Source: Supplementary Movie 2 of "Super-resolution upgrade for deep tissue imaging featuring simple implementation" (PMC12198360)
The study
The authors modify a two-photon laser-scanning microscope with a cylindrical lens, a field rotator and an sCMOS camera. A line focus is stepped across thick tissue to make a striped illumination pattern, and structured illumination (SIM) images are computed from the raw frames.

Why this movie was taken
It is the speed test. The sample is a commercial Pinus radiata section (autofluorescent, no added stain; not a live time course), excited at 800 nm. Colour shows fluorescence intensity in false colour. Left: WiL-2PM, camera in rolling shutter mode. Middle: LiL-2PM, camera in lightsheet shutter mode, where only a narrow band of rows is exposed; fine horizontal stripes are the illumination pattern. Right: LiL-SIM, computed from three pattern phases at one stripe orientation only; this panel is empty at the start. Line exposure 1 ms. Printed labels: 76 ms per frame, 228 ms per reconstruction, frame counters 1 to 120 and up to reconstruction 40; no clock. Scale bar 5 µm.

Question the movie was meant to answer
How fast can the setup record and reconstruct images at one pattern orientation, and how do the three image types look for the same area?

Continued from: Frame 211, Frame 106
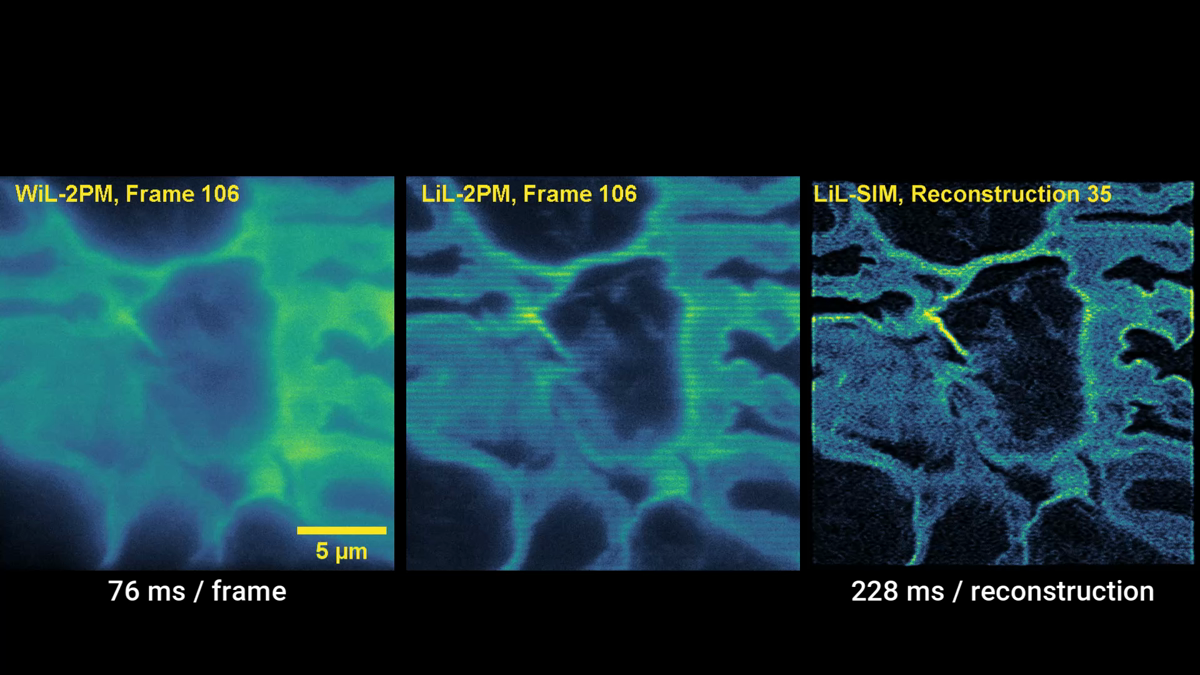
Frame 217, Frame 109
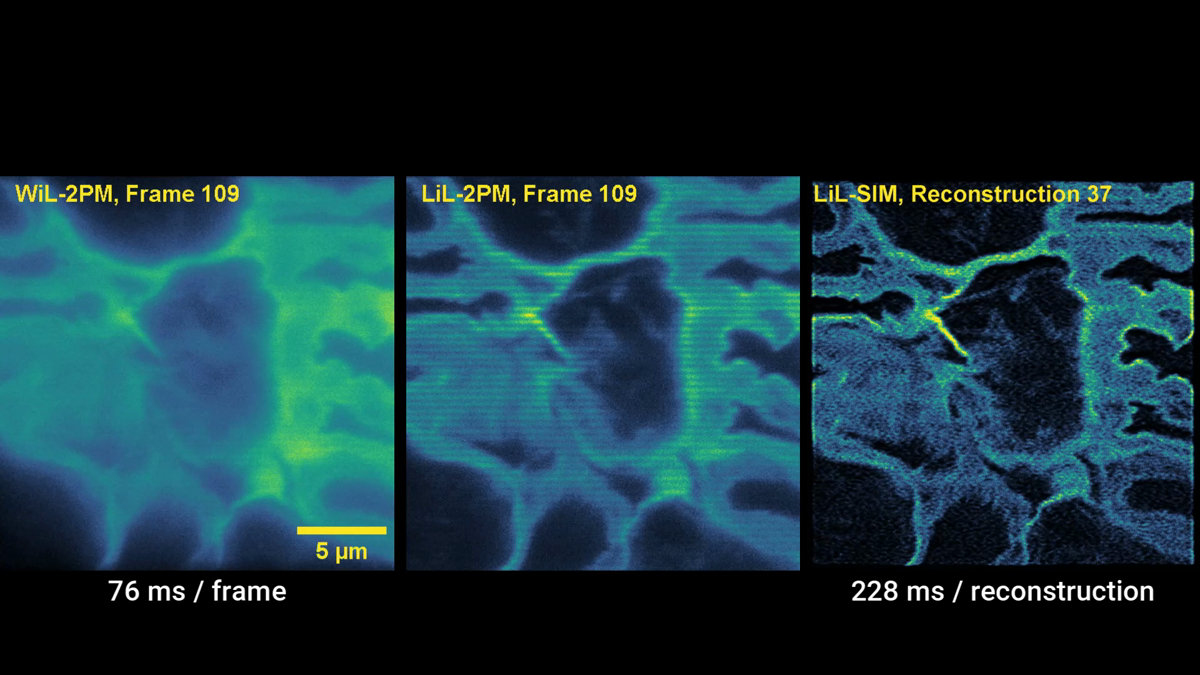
The pine tissue shows no movement or visible change over these three exposures, about 0.23 s. The bright strand looks more jagged in LiL-SIM reconstruction 36 than in 37 while holding its place in LiL-2PM, which again fits stripe residue in a rigid wall.

The fixed walls show that the dark gap beneath the cavity's wall band widens into a pocket about 2 µm long, right beside the compact bright body. LiL-2PM and LiL-SIM both show it. A space where several walls meet could be a natural gap between cells at their corner. In radiata pine, such gaps were found in the more severe compression woods but not in opposite wood, and where they are frequent the middle lamella at cell corners fluoresces weakly or not at all (PMC5015220). A natural gap right beside a lignin-rich corner lamella would therefore be an awkward pairing; in such wood a bright outer layer of the secondary wall would explain the body better. The narrow tail running from the pocket would equally suit a split that opened between weakly joined walls, so this plane does not establish the wood type.

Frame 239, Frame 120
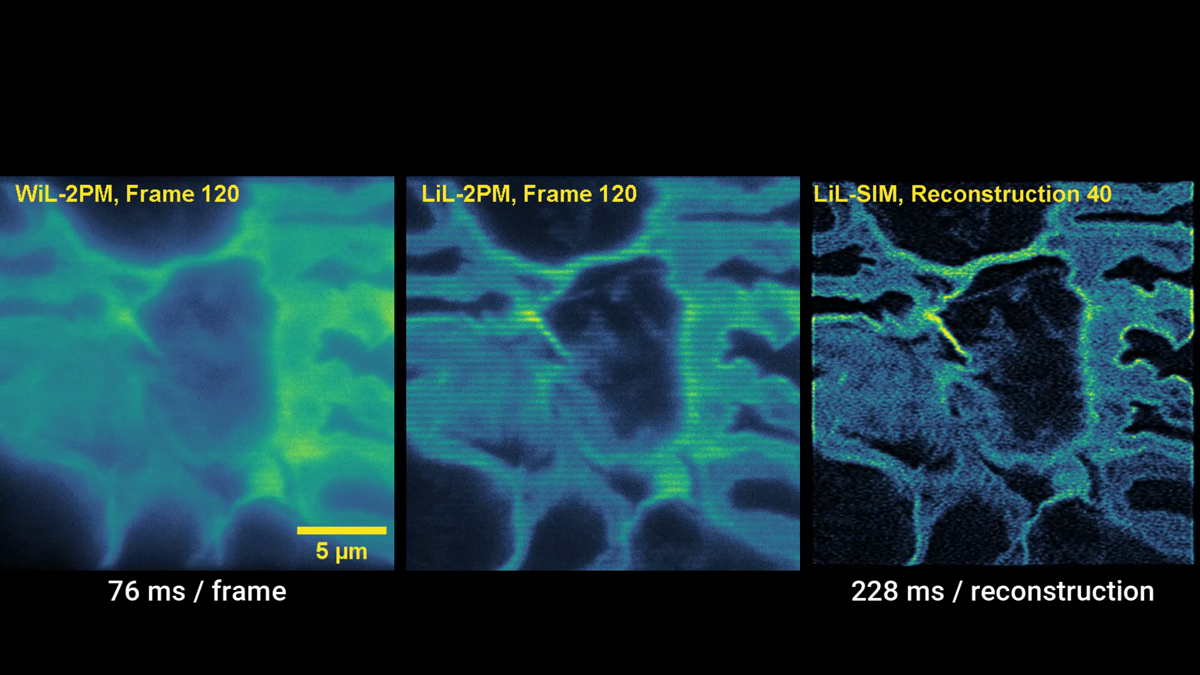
The pine walls hold their shape and position to the end, with no movement over these last 11 frames, about 0.8 s. Their fluorescence has not stayed quite constant: by frame 120, after about 9.1 s, the brightest walls in LiL-2PM are about 7% dimmer than at the start and the dark spaces about 18% brighter. Some bleaching of the phenolics may contribute, but walls toward the upper edge brightened while those below dimmed across a straight boundary parallel to the stripes, so scan or shutter drift is probably involved. Three more LiL-SIM reconstructions return the same dead, rigid framework, so its stillness, together with one stripe orientation, makes this a test of imaging speed and not of wall dynamics.

The broad, dimmer wall beside the strand holds one oblique bright fleck, just under 1 µm long, that keeps its place from reconstruction 37 to 40 while much of the finest speckle around it changes. LiL-2PM shows a matching bright spot, about 20% brighter than the wall around it, so the fleck is probably real and not a repeating processing artefact. It could be a small phenolic deposit or the edge of a wall fold or crack. Cell type, and whether the clefts are splits or natural spaces, stay unresolved in this single plane.

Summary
This pine section is dead, fixed tissue. In life, its walls stiffened the tissue and, in some cell types, helped carry water. Their fluorescence probably comes mainly from lignin and other phenolics, which known work shows two-photon excitation at 800 nm can reach.

Over 120 frames, about 9.1 s at 76 ms each, the walls, clefts and cavity material did not move. From frame 3 (about 0.23 s), LiL-SIM repeatedly returned the same framework, first showing reconstruction 40 at frame 118. Fast brightness ripples and changing fine grain came from the stripes, noise and processing.

LiL-2PM did lose contrast steadily: by frame 120 the brightest walls were about 7% dimmer and the dark spaces about 18% brighter than at the start, while the overall mean stayed constant, which suggests a rescaled display. WiL-2PM walls dimmed by only about 1.5%, and its dark spaces did not brighten. In LiL-2PM, walls toward the upper edge brightened while those below dimmed, across a straight boundary parallel to the stripes. Modest bleaching of the phenolics is therefore possible, but focus, scan or shutter drift fits at least as well. Cell type remains unknown.

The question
Partly answered. The labels give 76 ms per frame (about 13 per second) and 228 ms per one-orientation reconstruction (about 4.4 per second). The final counters, 120 and 40, fit three raw frames each, but without a clock they cannot verify the speed. The panels are not strictly synchronised: reconstruction 2 already appears at frame 5, before a sixth raw frame, and later ones run up to two frames early.

The comparison is clearer. WiL-2PM fills the cavity with haze (frame 1), LiL-2PM darkens it but keeps stripes, and LiL-SIM sharpens the strand and wall edges (frames 15 and 120). LiL-SIM also adds grain and exaggerates borders, and sharpens mainly across the stripes. Resolution gain and performance on moving tissue remain untested.

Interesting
1. The wall clefts are irregular, roughly aligned and show no obvious torus. They may be drying or cutting splits rather than bordered pits (moderate to low confidence); torn, curled wall flaps in the authors' depth stack of pine (Supplementary Movie 1) show that sectioning can damage such walls. Helical cavities of severe compression wood (PMC5015220) are another possibility. Depth stacks through the clefts, compared with gently dried and never-dried wood, would test this.

2. A strand, a fine thread and faint patches persist at and inside the cavity in LiL-2PM and LiL-SIM. The strand's tip is linked to the wall, and the largest patch carries sharp stripes, so both lie at least partly in this plane. They could be torn wall layers (low to moderate confidence), though dried residue is possible. Depth stacks would show how they join the wall; cellulose staining or Raman imaging would identify their composition.

3. A bright body, about 2 µm across, sits beside a dark pocket where walls meet near rounded spaces. It may be lignin-rich middle lamella at a cell corner, or the pocket may be an intercellular space as in compression wood, but the two readings fit poorly together: in radiata pine the corner lamella fluoresces weakly or not at all where such spaces are frequent (PMC5015220). A split is also possible (all low confidence). A wider field would identify the cells, and Raman or lifetime imaging, with polarised light for wall layers, could test lignification.

